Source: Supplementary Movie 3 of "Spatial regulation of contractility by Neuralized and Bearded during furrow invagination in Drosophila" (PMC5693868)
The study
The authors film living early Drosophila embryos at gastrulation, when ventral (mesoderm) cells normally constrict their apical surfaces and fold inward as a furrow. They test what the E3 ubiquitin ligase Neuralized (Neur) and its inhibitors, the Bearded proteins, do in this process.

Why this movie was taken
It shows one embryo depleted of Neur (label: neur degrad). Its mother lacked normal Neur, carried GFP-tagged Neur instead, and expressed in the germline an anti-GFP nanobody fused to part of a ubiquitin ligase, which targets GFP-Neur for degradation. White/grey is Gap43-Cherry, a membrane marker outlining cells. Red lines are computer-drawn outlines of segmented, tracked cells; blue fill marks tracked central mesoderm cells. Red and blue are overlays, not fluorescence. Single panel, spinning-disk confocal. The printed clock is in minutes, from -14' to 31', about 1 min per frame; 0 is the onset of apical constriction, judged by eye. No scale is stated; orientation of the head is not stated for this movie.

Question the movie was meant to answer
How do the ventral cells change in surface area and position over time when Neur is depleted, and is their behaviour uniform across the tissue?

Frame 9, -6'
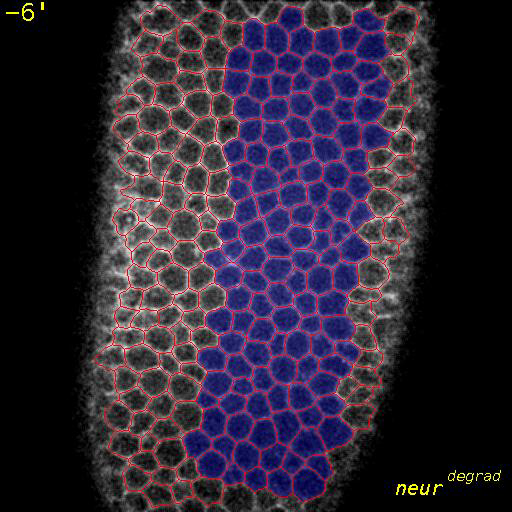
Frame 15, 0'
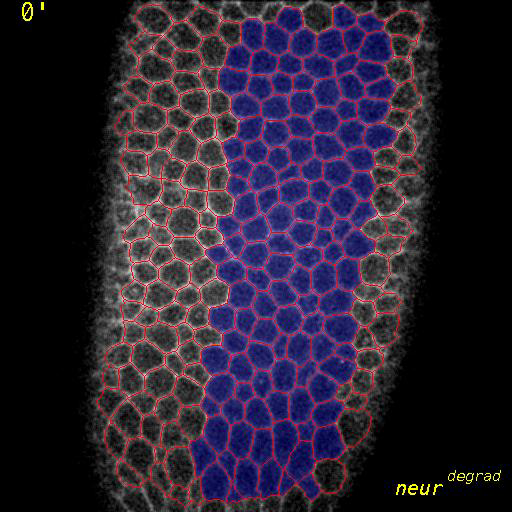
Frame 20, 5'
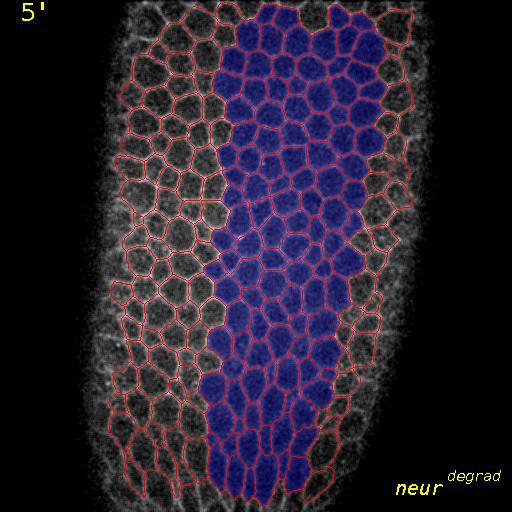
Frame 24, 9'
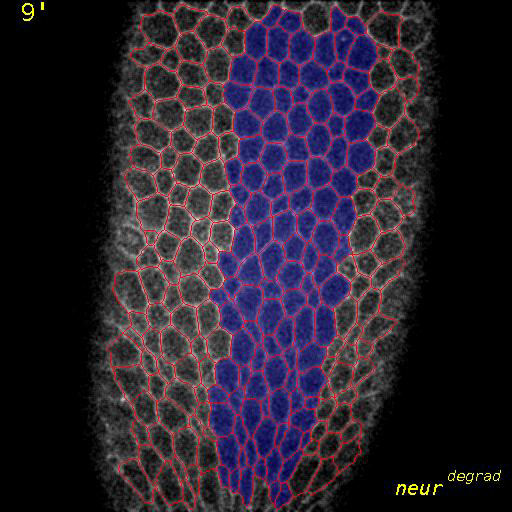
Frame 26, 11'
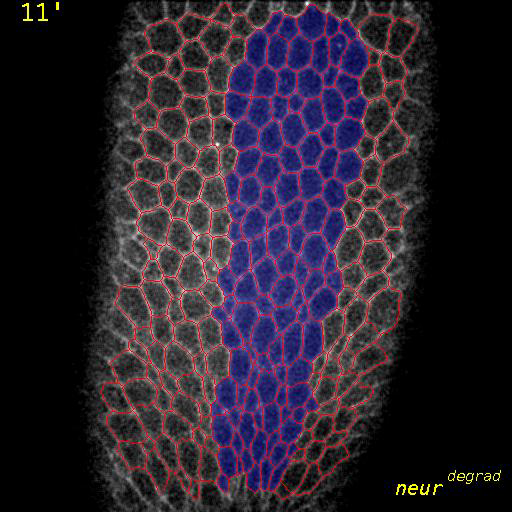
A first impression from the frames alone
Axial pull begins before mesoderm constriction, suggesting neighbouring morphogenesis runs on schedule. Seen: poleward stretch starts about 3 min before the by-eye onset, involves flanking cells, and reaches the middle by 5', while most mesoderm apices have hardly changed. Known: posterior midgut invagination stretches ventral tissue and normally starts after ventral furrow formation begins. Inference: if this pole is posterior, the pull is an internal clock showing that mesoderm constriction lags other gastrulation movements. That would make the delay mesoderm-specific and the eye-judged zero late relative to embryo age. Polarity is unknown, so early constriction beyond the view or the cephalic furrow could also pull.

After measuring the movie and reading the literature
Early end-stretch is real; its source is untested
In one Neur-depleted fly embryo the cells at one end of the belly are stretched lengthwise a few minutes before the marked start of constriction, but later lengthwise movements are slowed rather than early, so the stretch does not show that neighbouring tissues run on time, and what pulls remains untested.

The lower-end cells of this Neur-depleted embryo do stretch along the body axis before the printed start of constriction. Stretched blue cells rise from 1/15 at -10' to 4/15 at -4', 8/11 at -2' and 9/10 at 0'; flank cells follow (6/8 at -1'). Their apices are larger, not smaller, than at baseline until after 5', and the tissue flows towards that end. The middle follows weakly at 5'. The observation stands in one embryo.

Does this show neighbouring movements on schedule with a late zero? The decisive tests, midgut and head landmarks and an independent age, cannot be run here. What can be measured does not support it. Wild-type flank tissue begins extension-like strain by 10'-14' and holds about 2.5 %/min; the depleted embryo is instead shortening from 10' to 30'. The axial flow passes through the same order of states but slowly: the lower end reverses at 2'-4' in wild type and at about 15'-18' here. A late zero in an on-time embryo would give earlier, not later, extension. This compares one embryo with one.

Wild type does not, however, reproduce the early stretch. It flows to the same end from -2', but by counts its cells are at baseline until 0' (5/15 at -1' against 5/13 at -10'). A clear majority before zero was seen in none of five other embryos. I therefore narrow my earlier statement.

The reading I favour, at about 55%, is that slow and uneven furrow contraction pulls out its own weak neighbours. For it: bottom-first constriction in wild type and in this embryo, and slowing of flow with constriction. Against it: membrane spacing at the lower edge is unchanged before 0' and narrows only later, so no constriction is visible when the stretch begins; flank cells are stretched; and bottom-first constriction holds in only 2 of 6 embryos. A midgut pull remains possible at about 30%. The source is untested.

The paper prints this embryo in Fig. 3e and pools area in Fig. 3f and Supplementary Fig. 1d, where a mean area slightly above 1 fits early stretch, but I found no account of it. Supplementary Fig. 1c shows wide variation between such embryos. The nearest known result is axial stretch from the posterior endoderm (PMC4636290). What is left is a single-embryo case, and the missing extension is the part worth repeating.

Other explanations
(a) Posterior midgut or other neighbouring tissue pulling on schedule, zero late: about 30%. For: stretch precedes visible mesoderm narrowing, includes flank cells, and is clear before 0' only in the depleted embryo; later extension flow is fastest at the bottom in wild type and Brd, so bottom is probably posterior there; midgut is a known source of axial stretch. Against: no extension through 30'; slowed flow sequence; sna>BrdR pulled strongly to the top, -4.8 px/min at 3', as well as the bottom; mat>malpha+Tom lacks it. mat>malpha+Tom is a weak test because its view is oblique and its zero is also by eye. Contracting mesoderm could itself mask extension. Lateral-rim fading gives no sign of a late zero but depends on focus.
(b) Head or cephalic furrow pull: about 8%. No transverse fold seen; polarity unmarked.
(c) Projection, focus or tracking artefact: about 7%. Cells moving onto the curved end should look shorter; shape, area and motion agree.

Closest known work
Nearest: PMC4636290 (opened by passages): axial cell stretch in a gradient from the posterior, due to endoderm invagination and present in twist mutants; midgut onset leads germband extension by 1.5-3.5 min in three wild types. Same: graded axial pull from one end. Different: germband cells, mesoderm excluded. Left as new: one Neur-depleted embryo in which ventral and flank cells stretch before the by-eye zero and then shorten axially without extension.
PMC9187723 (opened by passages): the ventral band pulls on both polar caps; constriction uniform along the axis, which does not fit my uneven-constriction reading.
PMC4846315 (opened by passages): non-constricting neighbours elongate beside constricting mesoderm; lateral tissue still moves ventrally in sna twi embryos, so neighbouring tissue can move independently of mesoderm.
PMC5693868: source paper, opened.
PMC11081494, PMC8284804: seen only as search results.

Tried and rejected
My first report said wild type shows the same stretch before zero and nearly meets the refutation criterion. Per-cell counts do not support this (5/15 at -1' versus 5/13 at -10'); only the flow and a small mean shift repeat. Raw-threshold segmentation lost cells. Rim brightness as an age clock: focus-dependent. Membrane spacing as evidence of early edge constriction: came out against it before 0'; wild-type spacing falls from about -2' to -1' (21.9, 19.5) and the values from 5' are unreliable as the furrow opens. Movie 2: field too small. Median-slope and bootstrap fits differ in method in a check, so early small strains are not relied on.

